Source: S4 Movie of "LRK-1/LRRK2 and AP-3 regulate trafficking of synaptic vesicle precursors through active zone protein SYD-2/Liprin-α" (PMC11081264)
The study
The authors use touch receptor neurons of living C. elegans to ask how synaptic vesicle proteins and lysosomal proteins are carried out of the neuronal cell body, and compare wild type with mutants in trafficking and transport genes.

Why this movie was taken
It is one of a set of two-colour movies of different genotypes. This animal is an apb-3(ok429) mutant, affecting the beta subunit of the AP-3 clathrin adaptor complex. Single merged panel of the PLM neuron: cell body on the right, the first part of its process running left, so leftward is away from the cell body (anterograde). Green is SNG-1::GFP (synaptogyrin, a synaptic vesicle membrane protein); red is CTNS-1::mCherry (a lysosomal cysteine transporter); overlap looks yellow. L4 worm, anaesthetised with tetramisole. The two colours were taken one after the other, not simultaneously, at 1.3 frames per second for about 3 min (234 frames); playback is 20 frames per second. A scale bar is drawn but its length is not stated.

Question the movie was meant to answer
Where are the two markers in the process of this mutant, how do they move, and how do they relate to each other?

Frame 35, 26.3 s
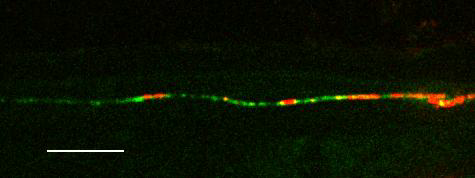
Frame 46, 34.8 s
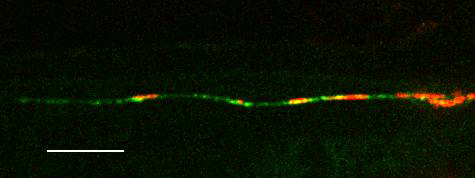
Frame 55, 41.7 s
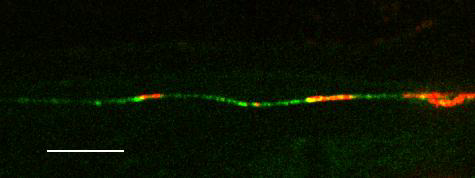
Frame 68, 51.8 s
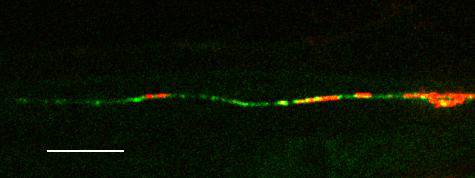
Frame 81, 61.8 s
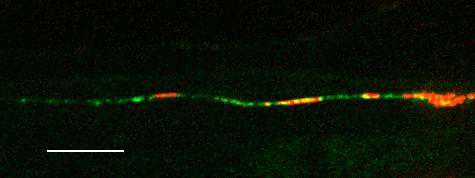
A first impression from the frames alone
SNG-1 content and compartment length give conflicting identities after two lysosomal compartments meet. Seen: before contact (about 30-35 s) the short compartment overlaps strongly with SNG-1, while much of the longer one is CTNS-1-rich. After separation (about 51 s) the short compact one is CTNS-1-rich with little SNG-1, and the longer one carries SNG-1 along much of its length. Length and direction suggest the two slid past each other, as the notes argue. SNG-1 content fits less well: the SNG-1-bearing short compartment could have stayed on the outer side while a CTNS-1-rich end of the longer one split off and went inward. Inference: either SNG-1 membrane changed partners during a pass of about ten seconds, or the meeting was contact followed by fission at a new place. A partner change would mean marker overlap here is not a fixed property of a carrier.

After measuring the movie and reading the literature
Two lysosomes pass; vesicle marker mismatch is coincidental
In one filmed meeting, two lysosome-like compartments in a worm nerve process slid past each other, and the apparent swap of synaptic-vesicle protein is best explained by nearly stationary green particles that each compartment moved over in turn.

Two things count against my reading and come first. The long compartment carries more SNG-1 over its same-pixel baseline after the meeting (1.34) than before (1.08), and the short compartment's green peak before contact (1.83 times its flanks) exceeds all 1,324 overlapping control windows. The decisive tests, unclipped intensities, simultaneous colours and photoconversion, cannot be run on this movie.

In this one event the two compartments pass each other. The short one makes an unbroken track through the long one. In the overlap it is a bulge about 7 px thick, against 4 px elsewhere, moving from x=324 to 343 over frames 57-62. Combined length falls from about 60 px to 42-43 px, the long compartment's own length, then recovers. Two objects held end to end would stay near 60 px. The short one emerges with its earlier length and nearly its earlier brightness.

The marker conflict comes from particles neither compartment carries along. The short compartment has SNG-1 at 1.1-1.3 times its flanks in frames 16-38 and 1.2-1.3 after. Between, a green spot crosses from its inner half (frame 38) to its outer half (frame 48), and a second does so at frames 52-54. Both then stay at x about 295 and 307 for 30 frames, while the long compartment slides about 27 px outward over them. The short compartment therefore turns from yellow to red, and the long one looks greener, without those spots riding on either. This largely meets the first reader's own refutation test. Some of the long compartment's rise is also a matter of where its dim, green outer tail is cut: with the tail it was already 1.19-1.26 before contact. A small residual rise is unexplained, so slight transfer is not excluded.

Two further passes could be measured and neither shows a swap: a dot passing a compartment later in this movie and a compartment passing a stationary one in the unc-104 movie. Small changes there are within scatter. Wild-type and lrk-1 meetings could not be scored.

The paper plots meeting CTNS-1 tracks in apb-3 (S3A Fig) and longer carriers (S4D), but I found no discussion of a pass. Its Methods accept co-transport only for identical paths with SNG-1 contained in CTNS-1. Organelles getting past one another in narrow axons is reviewed in PMC6823667.

Seen: passage and nearly stationary spots, in one event. Untested: what the spots are, why they are still, how the compartments pass. I put this reading at 91% and real SNG-1 transfer at 5%.

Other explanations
1. SNG-1 membrane transferred to the long compartment: about 5%. For: long one greener after (1.08 to 1.34). Against: it already read 1.22-1.25 at f48-49; the two tracked spots under it do not travel with it; the short one's level returns to its own earlier baseline.
2. Contact, then fission at a new place: about 2%. For: redder short compartment after. Against: end-to-end contact predicts about 59 px, not 42-43 px; continuous bulge; piece of equal length and brightness.
3. Colour delay, compression or clipping alone: about 2%. They add to the yellow/red look but cannot make a continuous track or spots still for 30 frames.
Not exclusive of the pass: the green spot was an SNG-1 domain shed by the short compartment before contact. For: it co-moved or overlapped for some 10 frames. Against: it enters from the inner side and leaves at the outer side.

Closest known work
PMC11081264 (opened by passages; source): same mutant and markers, long CTNS-1 carriers and meeting tracks; no analysis of one pass.
PMC6823667 (opened by passages): nearest for the behaviour; review of how cargo gets past stationary organelles in narrow axons by switching track; cites 'Cargos slow down when crossing stationary organelles' (Che 2016, title only). Not about lysosomal compartments or marker content.
PMC7478246 (opened by passages): SV precursors and lysosomes mostly move separately in mammalian axons; no meeting described in passages read.
PMC5716593 (opened by passages): apb-3 and SV carriers in PLM; no CTNS-1 meeting.
PMC3091875 (abstract only): tubular endosome fission, a model for a rival not seen here.
Left as new: only the description of this single pass; no new principle.

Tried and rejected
First kymographs used the wrong rows and were rebuilt along the traced process. Integrated red was dropped as a conservation test because red clips. The automatic bulge tracker jumps after f64, so only f55-64 was used. My first report said SNG-1 in the short compartment was back to baseline by f47-50; that was wrong, since its flanks had risen and absolute green was still 925, so the claim now rests on spot tracking. WT and lrk-1 meetings could not be scored. Frame-to-frame correlation of the green profile in the long compartment favours little movement (best shift -4 to +1 px over 4 frames in 9 of 10 tests, -10 in one) but correlations are modest, 0.40-0.79. Not possible here: unclipped data, simultaneous colours, photoconversion.

